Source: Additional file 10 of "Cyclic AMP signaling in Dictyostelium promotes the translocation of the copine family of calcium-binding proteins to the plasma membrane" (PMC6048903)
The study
The authors express copines, a family of calcium-binding proteins, tagged with GFP in the amoeba Dictyostelium discoideum (wild-type axenic strain NC4A2), and study where in the cell they are and what they bind.

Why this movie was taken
It is one of a series testing each tagged copine, and GFP alone, under a natural stimulus. Here the protein is copine F with GFP at its N-terminus (GFP-CpnF; green shows where the protein is). Cells were starved for 1 h, pulsed with 50 nM cAMP every 6 min for 5 h, then plated on glass in buffer with 2 mM calcium and 2 mM caffeine, which stops them making their own cAMP. They were then stimulated globally with a 5 µM cAMP solution. Live laser scanning confocal imaging, 60x oil objective, single panel, one image every 3 s (21 frames, about 1 min), played at 2 frames per second. No clock or scale bar is visible in the frames seen; whether the first frame precedes the stimulus is not stated.

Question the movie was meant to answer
Does the distribution of GFP-CpnF in the cell change after cAMP is added, and if so when and where?

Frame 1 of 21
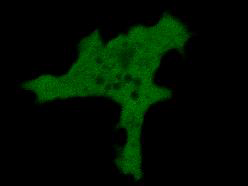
The GFP-CpnF in this starved *Dictyostelium* amoeba is still a soluble, cytosolic protein. The signal is even through the cell body and out into every extension, with no brighter rim at the plasma membrane and no labelled organelles. The small round gaps are probably vacuoles, whose lumens and membranes both lack the protein, and the larger, faintly dimmer central area may be the nucleus. The cell is spread on the glass with several broad extensions pointing different ways and no single dominant front, as expected without a cAMP gradient, though touching neighbours cannot be fully excluded from this outline.

Copines carry two C2 domains, which in other work bind acidic phospholipids when calcium rises, and an A domain thought to bind partner proteins. Starvation and cAMP pulses prepare the cell for aggregation by raising levels of the cAMP receptor cAR1. In such cells, cAMP is known to trigger G-protein signalling, actin remodelling and calcium entry within seconds to tens of seconds. Caffeine blocks the cell's own cAMP relay, so the added dose should dominate.

The experiment asks whether that signal moves CpnF from cytosol to membrane. This frame looks like the unstimulated state, although a response not yet begun would look the same.

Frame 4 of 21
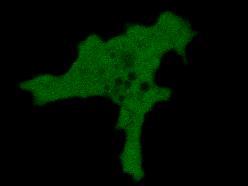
GFP-CpnF stays cytosolic through these first 9 s or so: neither the cell edge nor the vacuole borders gain signal, so the protein shows no detectable shift to membrane yet.

The cell itself is spreading. Its outline gains about five times as much area as it loses, a net growth of roughly 6%, mostly at the ends of two broad lobes, one of which also lengthens a thin spike. Smaller parts pull back: side projections near the tip of the long, narrow extension are drawn in and a pointed one on the broad body is blunted. Actin assembly at the lobe ends probably drives the advance, though actin is not labelled. This is the opposite of the whole-cell rounding ("cringe") that a uniform cAMP dose is known to cause within tens of seconds. Either cAMP has not yet arrived or its response is still too early to see.

The vacuoles rearrange from one 3 s image to the next, perhaps carried by motors along microtubules, though some may simply cross the focal plane. The dimmer central area stays roughly in place while they move, which modestly supports its being the nucleus.

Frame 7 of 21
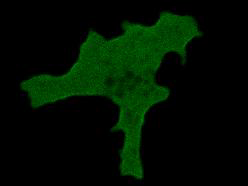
GFP-CpnF is probably beginning to move from cytosol to plasma membrane. By about 18 s a thin, faint rim edges much of the cell, clearest along the smooth inward-curving borders between extensions, while the cytosol has dimmed by about a tenth. The rim is barely evident 3 s earlier, so onset is abrupt. Vacuole borders stay unlabelled, suggesting a preference for the plasma membrane. cAMP-triggered calcium entry could drive this by letting the C2 domains bind acidic lipids on its inner face, but calcium is not measured here. A focus shift could sharpen the outline, though it would less easily make the edge brighter than the interior, so the next frames must confirm it.

The cell goes on spreading, mainly at the lobe ends, and its outline now encloses about 13% more area than at the start. Lobes become more angular and one side projection narrows to a spike, perhaps as cortical tension pulls the membrane between adhesions; there is no whole-cell cringe.

The dim central area faded at about 12 to 15 s, while the cytosol had barely dimmed. Loss of surrounding protein therefore does not explain it; more likely the nucleus, if that is what it is, left the imaged plane as the cell flattened or focus drifted.

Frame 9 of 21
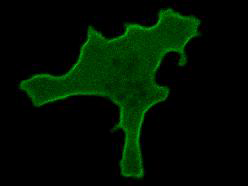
GFP-CpnF is now clearly moving from cytosol to plasma membrane, which confirms the tentative onset at 18 s. The rim strengthens at 21 s and again at 24 s, while the cytosol dims throughout the cell. A focus shift alone would not readily produce this paired gain and loss. Protein already in the cytosol is probably diffusing to the cortex and being caught there, since a few seconds is enough for diffusion across a cell but far too short for new synthesis.

Membrane binding appears around nearly the whole outline, along inward-curving sides and lobe ends alike, with no single favoured front. That fits receptors activated all over by uniform cAMP. C2 domains binding acidic lipids as calcium rises is one possible cause, but calcium is not measured, and the copine group argues that CpnF moves much later than the cAMP-evoked calcium rise, so a slower lipid or partner-protein change is also plausible (PMC6679068).

Vacuoles stand out less, partly because the surrounding cytosol has lost protein, and their borders show no clear recruitment. The cell is still spreading: two broad lobes advance, and the end of the long extension fans out while its middle narrows only slightly.

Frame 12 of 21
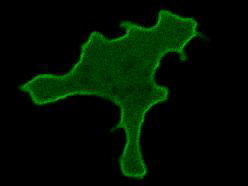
GFP-CpnF stays bound at the plasma membrane through 33 s, and its movement from the cytosol has levelled off. From about 27 s the rim no longer strengthens and the cytosol no longer dims, having lost roughly a quarter of its starting signal. Much of the protein is still in the interior, so recruitment is partial, perhaps limited by available binding sites or by how strong the membrane signal is. Individual molecules may still be exchanging between the two pools; a steady rim cannot show this. The rim still runs around nearly the whole cell, and the brighter patch at the base of a new hooked projection may simply be folded or tilted membrane.

The cell's outward spread stops at about the same time: its area peaks near 27 s, and the ends of the broad lobes then draw back slightly. The cortex remodels under the rim. The sharp projection on the broad body pulls back into a rounded bump, its neighbour grows into the hook, and the end of one lobe sharpens. The previously smooth inward-curving sides become slightly wavy, perhaps as cortical contraction leaves slack membrane. The cell remains spread, so there is still no full cringe.

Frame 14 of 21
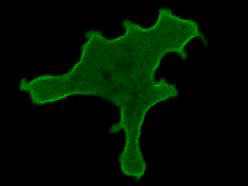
GFP-CpnF is probably starting to leave the plasma membrane by 39 s, ending the plateau. The rim is thinner and less continuous, first at the lobe ends, where it already weakens at 36 s, and the cytosol looks slightly brighter. Dim patches, probably vacuoles, stand out again in the central body, as expected if protein is refilling the cytosol around them. Whatever held the protein at the membrane may be fading, but the loss is still small and a focus change could contribute.

Meanwhile, the cell pushes out membrane at several separate sites. The stubby lobe beside the long extension grows most, roughly doubling its area between 33 and 39 s and becoming broad and angular; a spike on that extension thickens into a knob, and other tips sprout small projections. Renewed actin assembly around the cortex could drive this. So could pressure-driven blebbing, in which fluid pressure rather than actin pushes the edge in this species (PMC5800805); neither actin nor the cortex is labelled. The new protrusions are filled with diffuse signal and have little sharp rim, so CpnF does not favour advancing edges. The bright streak at the base of the growing lobe may be folded membrane or the old edge.

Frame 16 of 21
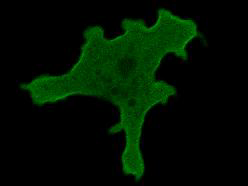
GFP-CpnF is now clearly returning from the plasma membrane to the cytosol, confirming the release suspected at 39 s. The rim weakens at 42 s, and by 45 s it has mostly gone from the lobe ends and persists as thin lines along inward-curving sides, while the cytosol brightens. Loss of the rim with cAMP presumably still present suggests an adapting signal, in which calcium, membrane lipids or a partner protein could be the part that fades. The rim stayed above half its peak strength for only about 20 s, from roughly 22 to 42 s, and about a third of it remains now.

Small vacuoles are again outlined, as is a larger round dim area in the central body. Its return near its original place supports the nucleus reading. Because it faded before the cytosol emptied, it probably left and re-entered the imaged plane, with the refilling cytosol now adding contrast; a large vacuole remains possible.

The cell still protrudes in places as CpnF leaves: the bump on the broad body swells into a rounded knob and the hook broadens, probably through actin assembly, while the stubby lobe starts to shrink. The knob and hook fill with diffuse protein without a strong rim, so continued protrusion does not need sustained CpnF enrichment at its edge.

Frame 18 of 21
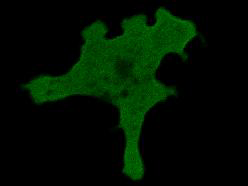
GFP-CpnF has almost completely returned to the cytosol. The remaining rim fades at 48 s, and by 51 s only faint traces edge a few inward-curving borders, while the interior is nearly as even as at the start, though still about a tenth dimmer. Release took roughly 15 s, about twice as long as the 8 s or so of recruitment. Such reversal shows that binding was a transient switch, not lasting attachment. It could follow a brief calcium rise being cleared by pumps, but slower changes in lipids or partner proteins would look the same here.

The dim central area holds its place while smaller vacuoles shift around it, strengthening the nucleus reading. At roughly 90 kDa, the fusion would probably be too large to diffuse freely through nuclear pores.

Cell shape keeps changing after CpnF leaves. The knob and former hook on the broad body enlarge, while most other parts give ground: the long extension withdraws its side projection and rounds its tip, and the stubby lobe draws back by about a quarter and smooths its outline. Overall the cell loses slightly more area than it gains, so it may be concentrating actin assembly in fewer protrusions.

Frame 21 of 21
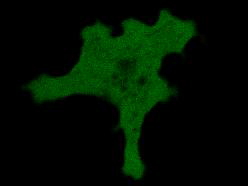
GFP-CpnF has completed its return to the cytosol and stays there: the last rim traces fade by about 54 to 57 s, and no second recruitment appears by 60 s. With cAMP probably still present, this fits an adapting response, though the movie cannot separate a calcium change from lipid or partner-protein changes. Counting the fading traces, the rim lasted about 35 s from its onset at 18 s. The stimulus is not marked here, so the delay before that onset is uncertain.

Retraction now outweighs protrusion. The former hook loses about a fifth of its area, so the cleft between it and the neighbouring lobe becomes shallower because the crest beside it pulls back while the floor of the cleft stays where it was. That neighbouring lobe withdraws its thin side projections, and the opposite lobe shortens. Gains are local: the knob on the broad body widens, and membrane advances into the inward-curving border next to the stubby lobe. The cell is probably resorbing weakly attached tips while a few sites keep advancing, all without the protein at the membrane.

Vacuoles gather and shift beside the stable dim centre, still the likely nucleus, with no GFP-CpnF on their borders.

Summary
Copine F behaves as a reversible membrane-binding protein in this starved amoeba. From 0 to about 15 s, GFP-CpnF is spread through the cytosol. At 18 s a faint rim appears at the plasma membrane, and by 27 s it is at full strength around nearly the whole cell while the cytosol has lost about a quarter of its signal, so existing protein is moving outward. The rim holds to about 33 s. Release begins at 36–39 s, first at lobe ends, is obvious by 45 s and is complete by about 54–57 s; no second recruitment follows by 60 s.

The mechanism is open. C2 domains bind acidic lipids when calcium is high, and in other work cAMP evokes a calcium rise that peaks near 12 s and returns toward baseline within 50 s (PMC13696953). The copine group argues that CpnF moves too late to be answering that rise directly (PMC6679068). Calcium is not measured here.

The cell never cringes. Its outline grows by almost a fifth from the start to 27 s, mainly at lobe ends, although a changing optical section may contribute. From about 36 s a few lobes swell in turn, probably through actin assembly or blebbing, while other tips retract and the cell shrinks slightly.

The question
Yes: GFP-CpnF moves transiently from the cytosol to the plasma membrane around nearly the whole cell, with no favoured front and no visible vacuole recruitment. Frame 1 shows the cytosolic state, frame 7 (18 s) the onset, frame 12 (33 s) the strong rim, frame 16 (45 s) release and frame 21 (60 s) recovery.

The movie answers whether and where clearly, but when only partly. The rim lasts about 35 s including its faint phases and about 20 s above half its peak. The moment of cAMP addition is not marked in the images; the captions of the sister movies say imaging ran every 3 s after stimulation, so if that holds here the delay is roughly 18 s. One cell cannot by itself prove that cAMP caused the change, but the sister movies support it: the cell with GFP alone forms no rim, while one with GFP at the other end of CpnF forms a transient rim with its nucleus in view. No buffer-only control was examined.

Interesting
1. New protrusions have little rim. From 36 to 45 s the swelling lobes contain diffuse protein, while older inward-curving sides keep thin rims. Fresh membrane may lack the right lipids, dense actin may limit access, or the lobes may be blebs that leave the old cortex behind; sloping edges could also blur a rim. Moderately sure of the pattern, unsure of the cause. Test with a general membrane dye, an acidic-lipid probe and an actin marker, imaged in three dimensions.

2. Spreading stops as CpnF reaches its peak, and local swelling starts as it begins to leave. A shared upstream signal seems likelier than CpnF controlling shape, and one cell may show coincidence. Low confidence. Test by timing both in many cells, including *cpnF* nulls.

3. Copines differ in timing. Counting from each movie's first frame, the rim peaks near 9 s for GFP-CpnE but 27–30 s for GFP-CpnF and about 33 s for GFP-CpnC, so a single calcium rise may not time them all. One cell each, and start times may differ. Recruitment of CpnF is also partial and ends by itself. Sure of the reversal, unsure of the mechanism. Test with a calcium sensor in the same cell, calcium-free buffer, C2-domain mutants and a second cAMP dose.

